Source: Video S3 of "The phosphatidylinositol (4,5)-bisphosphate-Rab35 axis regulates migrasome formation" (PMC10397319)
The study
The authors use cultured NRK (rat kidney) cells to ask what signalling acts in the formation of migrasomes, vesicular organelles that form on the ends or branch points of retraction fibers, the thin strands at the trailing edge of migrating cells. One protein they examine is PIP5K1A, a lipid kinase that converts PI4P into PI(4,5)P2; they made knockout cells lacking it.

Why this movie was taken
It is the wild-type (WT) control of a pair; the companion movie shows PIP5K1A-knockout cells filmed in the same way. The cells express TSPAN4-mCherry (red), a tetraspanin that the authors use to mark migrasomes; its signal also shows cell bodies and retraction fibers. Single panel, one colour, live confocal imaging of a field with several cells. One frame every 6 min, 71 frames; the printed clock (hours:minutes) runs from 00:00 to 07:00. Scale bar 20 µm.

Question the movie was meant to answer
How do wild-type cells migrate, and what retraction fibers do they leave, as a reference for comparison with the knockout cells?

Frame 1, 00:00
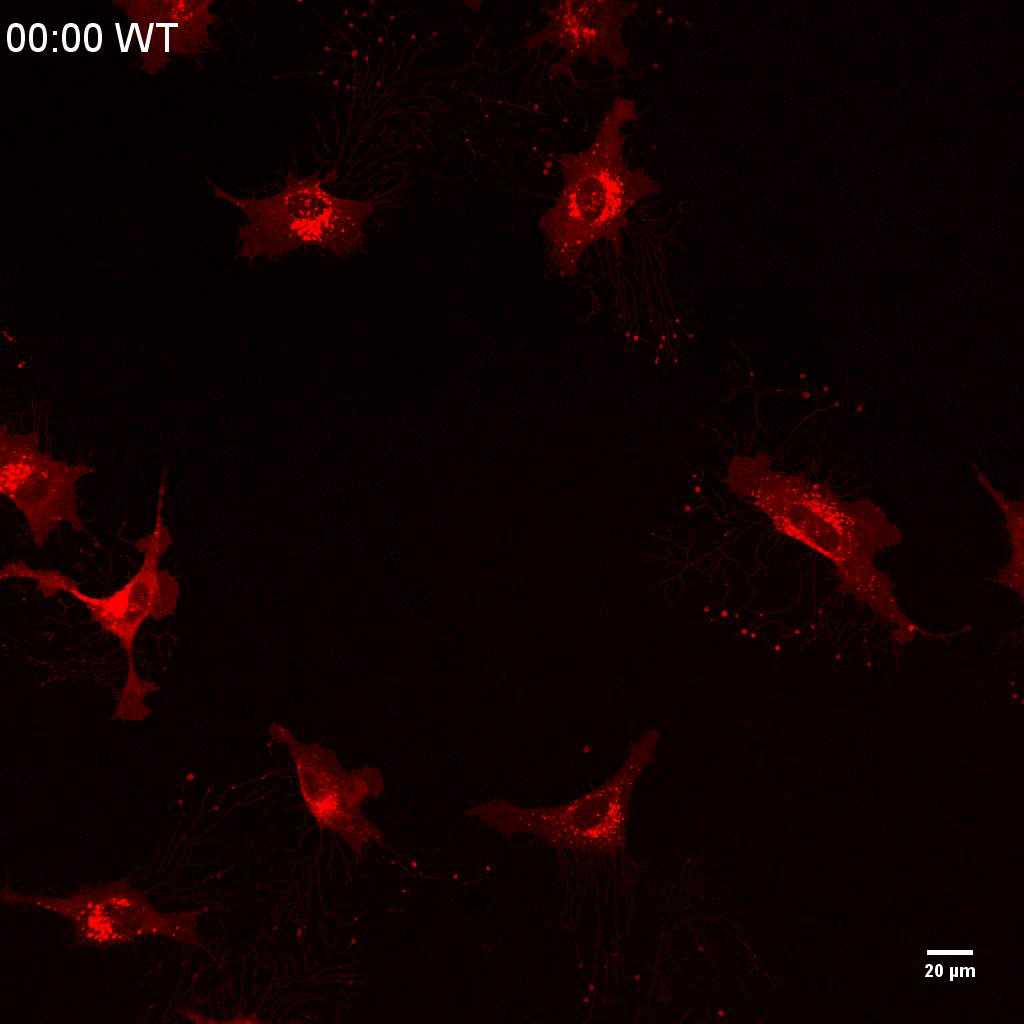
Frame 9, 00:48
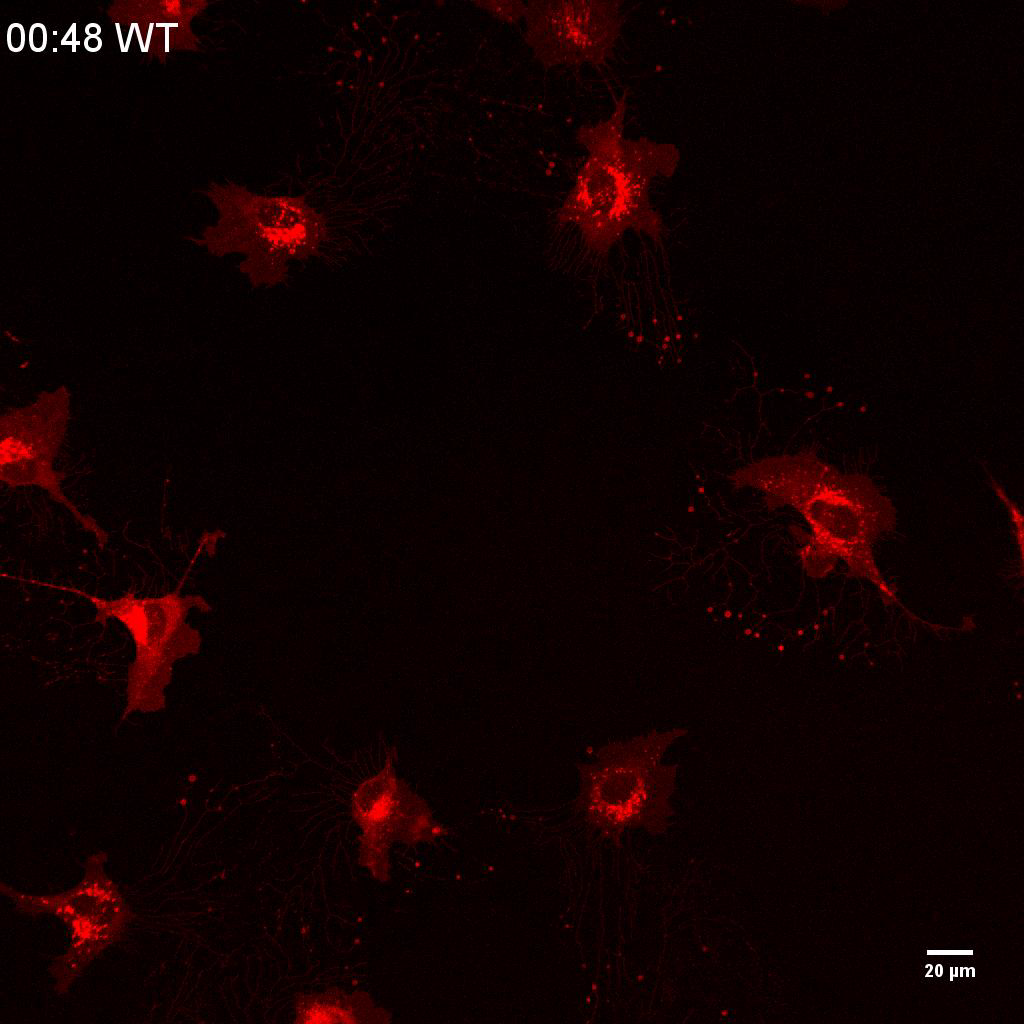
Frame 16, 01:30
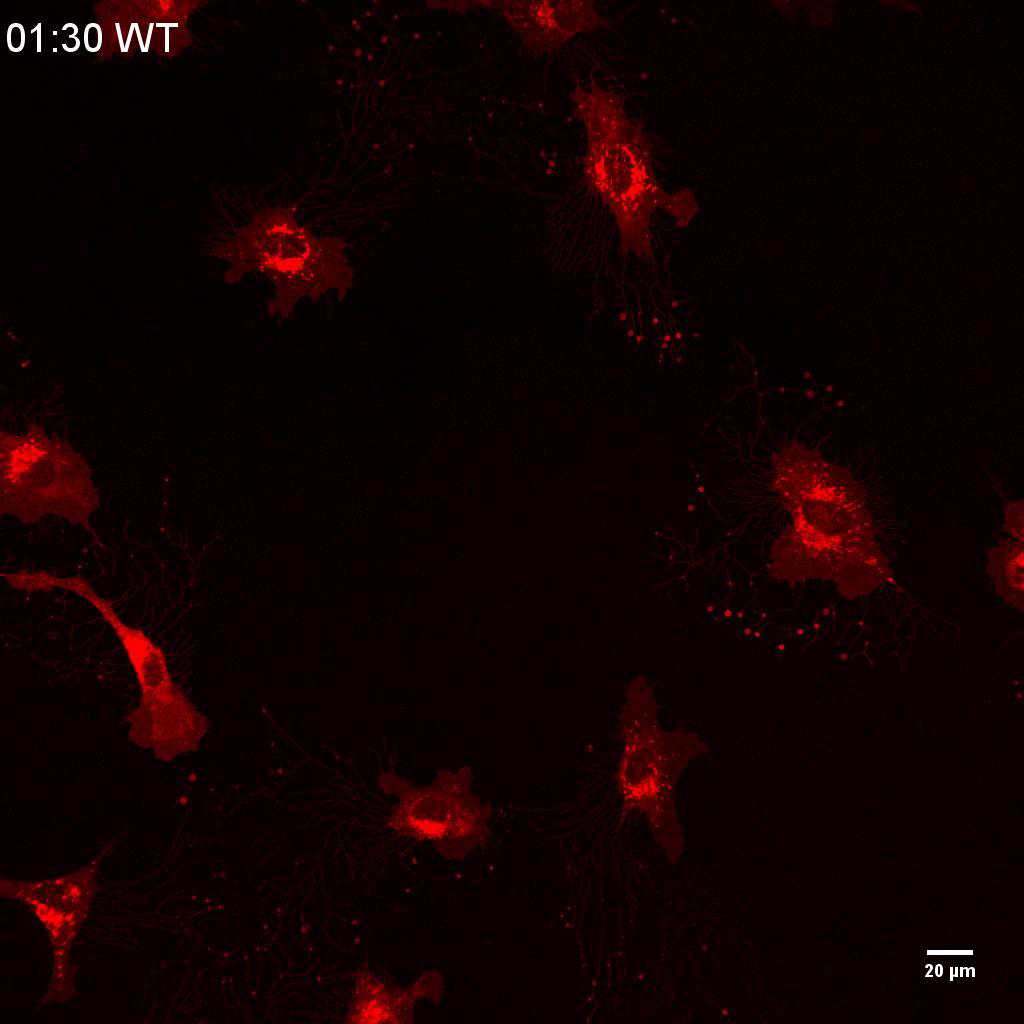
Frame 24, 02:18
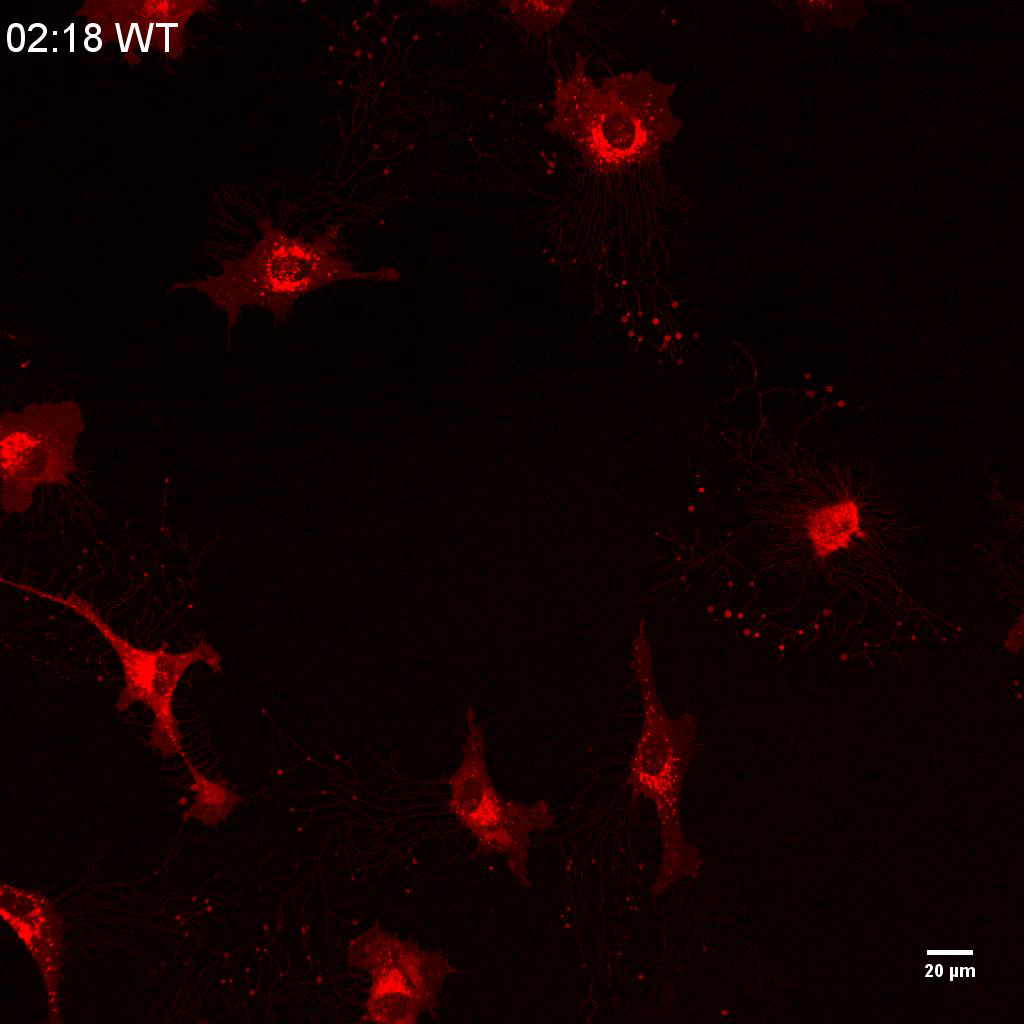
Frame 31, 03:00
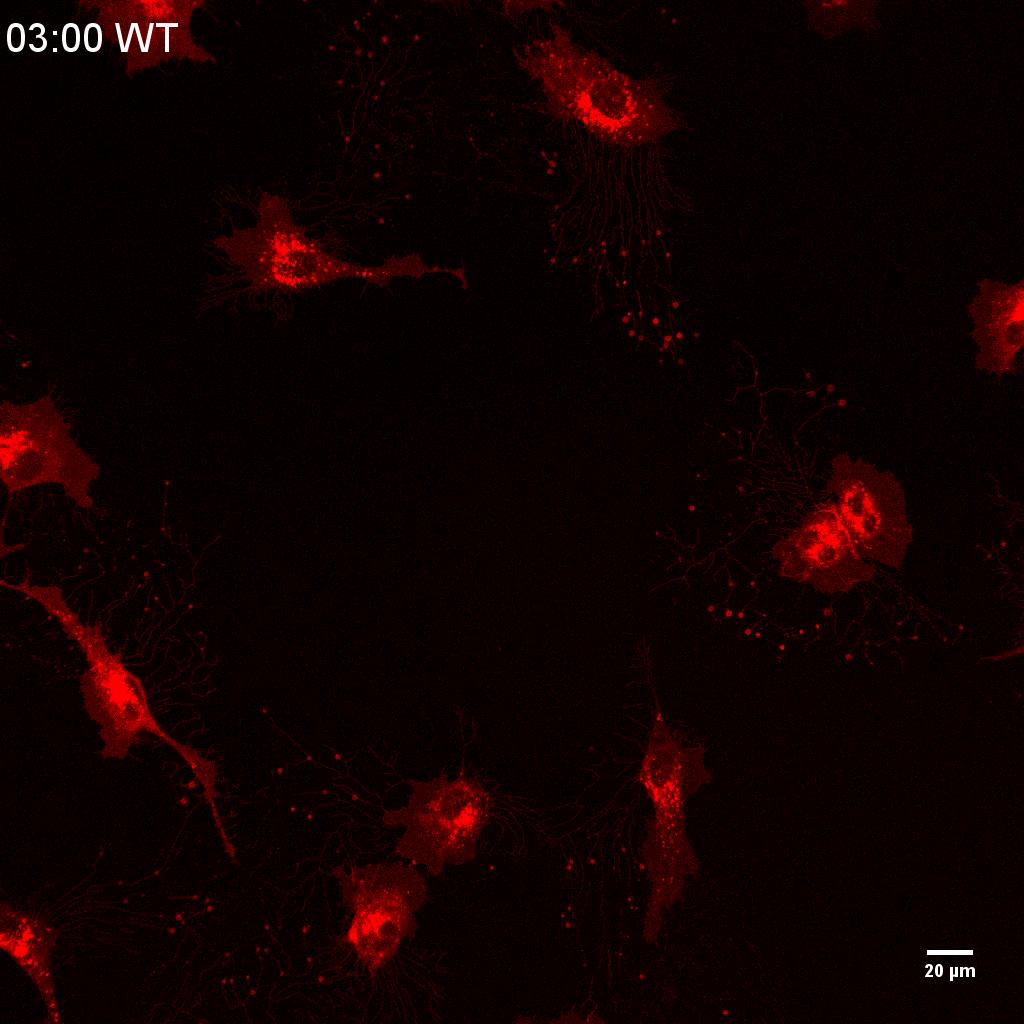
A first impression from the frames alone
Migrasome-like beads vanish where a cell body returns but last for hours where none crosses. Seen: most uncrossed rim beads stay fixed. Beads under the daughters and under the returning upper right cell are mostly gone or hidden. My earlier count was 1 of 16 crossed-and-cleared beads remaining, against 19 of 34 never crossed. Inference: migrating cells may clear their own or their sisters' migrasomes by uptake, tearing or rupture, so migrasome number would depend on revisiting as well as production. This could bias any wild-type/knockout count if motility differs. The background treats only formation.

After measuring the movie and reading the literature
Migrasomes mostly gone after cells crawl over them
In one movie of normal cells, none of 12 bright vesicles (migrasomes) that a cell crawled deeply over was still in place afterwards, while about 78% of untouched ones were; at least one was carried off and set down nearby, and what happened to the rest is not known.

What is missing comes first: these one-colour, one-plane movies at 6-minute steps cannot test uptake, rupture or tearing, and beads were not matched on age or fibre attachment. The claim is therefore that beads lose their place when crossed; the cause is untested.

Migrating NRK cells leave fibres carrying TSPAN4 beads, the migrasomes. I located fixed beads, outlined the cells, and asked whether each bead was still there after a cell had covered it and left, compared with uncrossed beads over the same frames. In the WT movie 22 of 46 bright crossed beads survived, against 87% of matched beads. Dose matters: 21/30 survived when only the cell margin touched them, 0/12 when deep under the cell (matched 78%). Uncrossed beads near cells survived at 82% and sham crossings at 87%, so the method does not create the loss. Hiding is excluded for these beads because the site is bare again, but 7 more were never uncovered.

The PIP5K1A-knockout movie repeats it with fewer events: bright beads 10/20 against 95%, deep 1/4. Its faint beads show a smaller deficit (0.15, CI 0.02-0.27), none from grazing, and decline without crossing too. The other three movies are not testable.

Close views show one bead caught by a lamella, apparently carried along a thin process, then left beside a neighbour; two others are gathered at a cell edge and one bright bead remains. So at least one 'vanished' bead was moved. Around 18 lost WT beads, neighbouring bead counts fell from 13 to 2, whereas control neighbourhoods kept 88%, but 7 of the 18 had none detected before and longer transport would be missed. Bead contrast under thin lamella falls unevenly in WT and not clearly in the knockout, so quick uptake is not shown.

Uncovered beads are lost at 0.11-0.13 per hour in WT, the same order as the 400-minute persistence in a review. That crossing biases WT/knockout counts is untested: both lines lose beads, speed is reported equal (Fig. S3a), and revisiting was not measured.

In what I opened (Fig. 1, Fig. S3, legends, text of S1-S2, long text sections) the paper does not report bead loss; Figs 2-5 images and S4-S9 were not viewed. Reviews state that migrasomes rupture or are engulfed, and PMC10584828 speculates that absorption is a clearance route. What remains new is the crossing-dependent count and one carry-and-release event: a new case of a known kind.

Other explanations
1. Hidden under the cell: excluded for the 46 WT and 20 KO bright beads later uncovered; open for 7 WT and 7 KO beads never uncovered. Under 5%.
2. Ageing/rupture coinciding with crossing: same-time uncrossed beads (WT 84-87%) and WT shams (87-89%) argue against. Age and fibre attachment were not matched, and the first-found KO faint beads decline by themselves (74% matched; 49% for the deep windows), so part of the KO effect may be ageing. About 10%.
3. Segmentation/detection bias: sham, near-cell controls and the montage of 24 WT events argue against; faint beads suffer compression artefacts. About 5%.
4. Displacement, not destruction: seen in at least one bead, probably also the pair; share unknown because tracking under the cell was not possible.
5. Rupture, tearing or re-fusion with the cell: cannot be told apart with this marker.
6. Bias of WT/knockout counts by crossing: untested. Loss occurs in both lines and the paper reports equal migration speed (Fig. S3a), but revisiting rate was not measured.

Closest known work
Nearest: PMC10584828 (opened; review): mean presence about 400 min, then rupture or absorption; it says no study demonstrates a special removal process and speculates that absorption by other cells is one clearance route. Same idea, as speculation. 
PMC11473597 (opened; review): detached migrasomes rupture or are engulfed, documented in L929 cells (Ma 2015; Zhu 2021), mechanism unclear; may also stay adhered.
PMC9023195 (opened; review): migrasomes left by one cell can be taken up by surrounding cells.
PMC7617726 (opened; review): intact for up to several hours, then rupture or uptake.
Left as new: survival counted against crossing, with dose dependence, in two movies; and one carry-and-release. The primary papers (Ma 2015; Zhu 2021) were not opened and may already show such events.

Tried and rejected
A check (larger sham/lamella script) returned nothing; rerun smaller as checks. Phase correlation for drift was dominated by cell movement; bead matching used instead.
Against my reading: (a) about half of all crossed beads survive; grazing costs little, and nothing in KO faint beads. (b) Under thin lamella WT bead contrast falls only partly and unevenly (0.96 at frame 0, 0.74 at 2, 0.38 at 3, 0.66 at 4, about 0.3-0.6 later; n falls to 7-8) and KO contrast does not fall clearly (0.74-1.00 through most frames to 10), so it gives no evidence of quick uptake, and cell puncta also contaminate it. (c) KO faint-bead deficit is small (0.15, CI 0.02-0.27). (d) KO uncovered loss rests on few losses (4 or 20). (e) One 'lost' bead was really moved.
Not done: tracking which cell made each bead, age matching, uptake tests, revisiting rate.

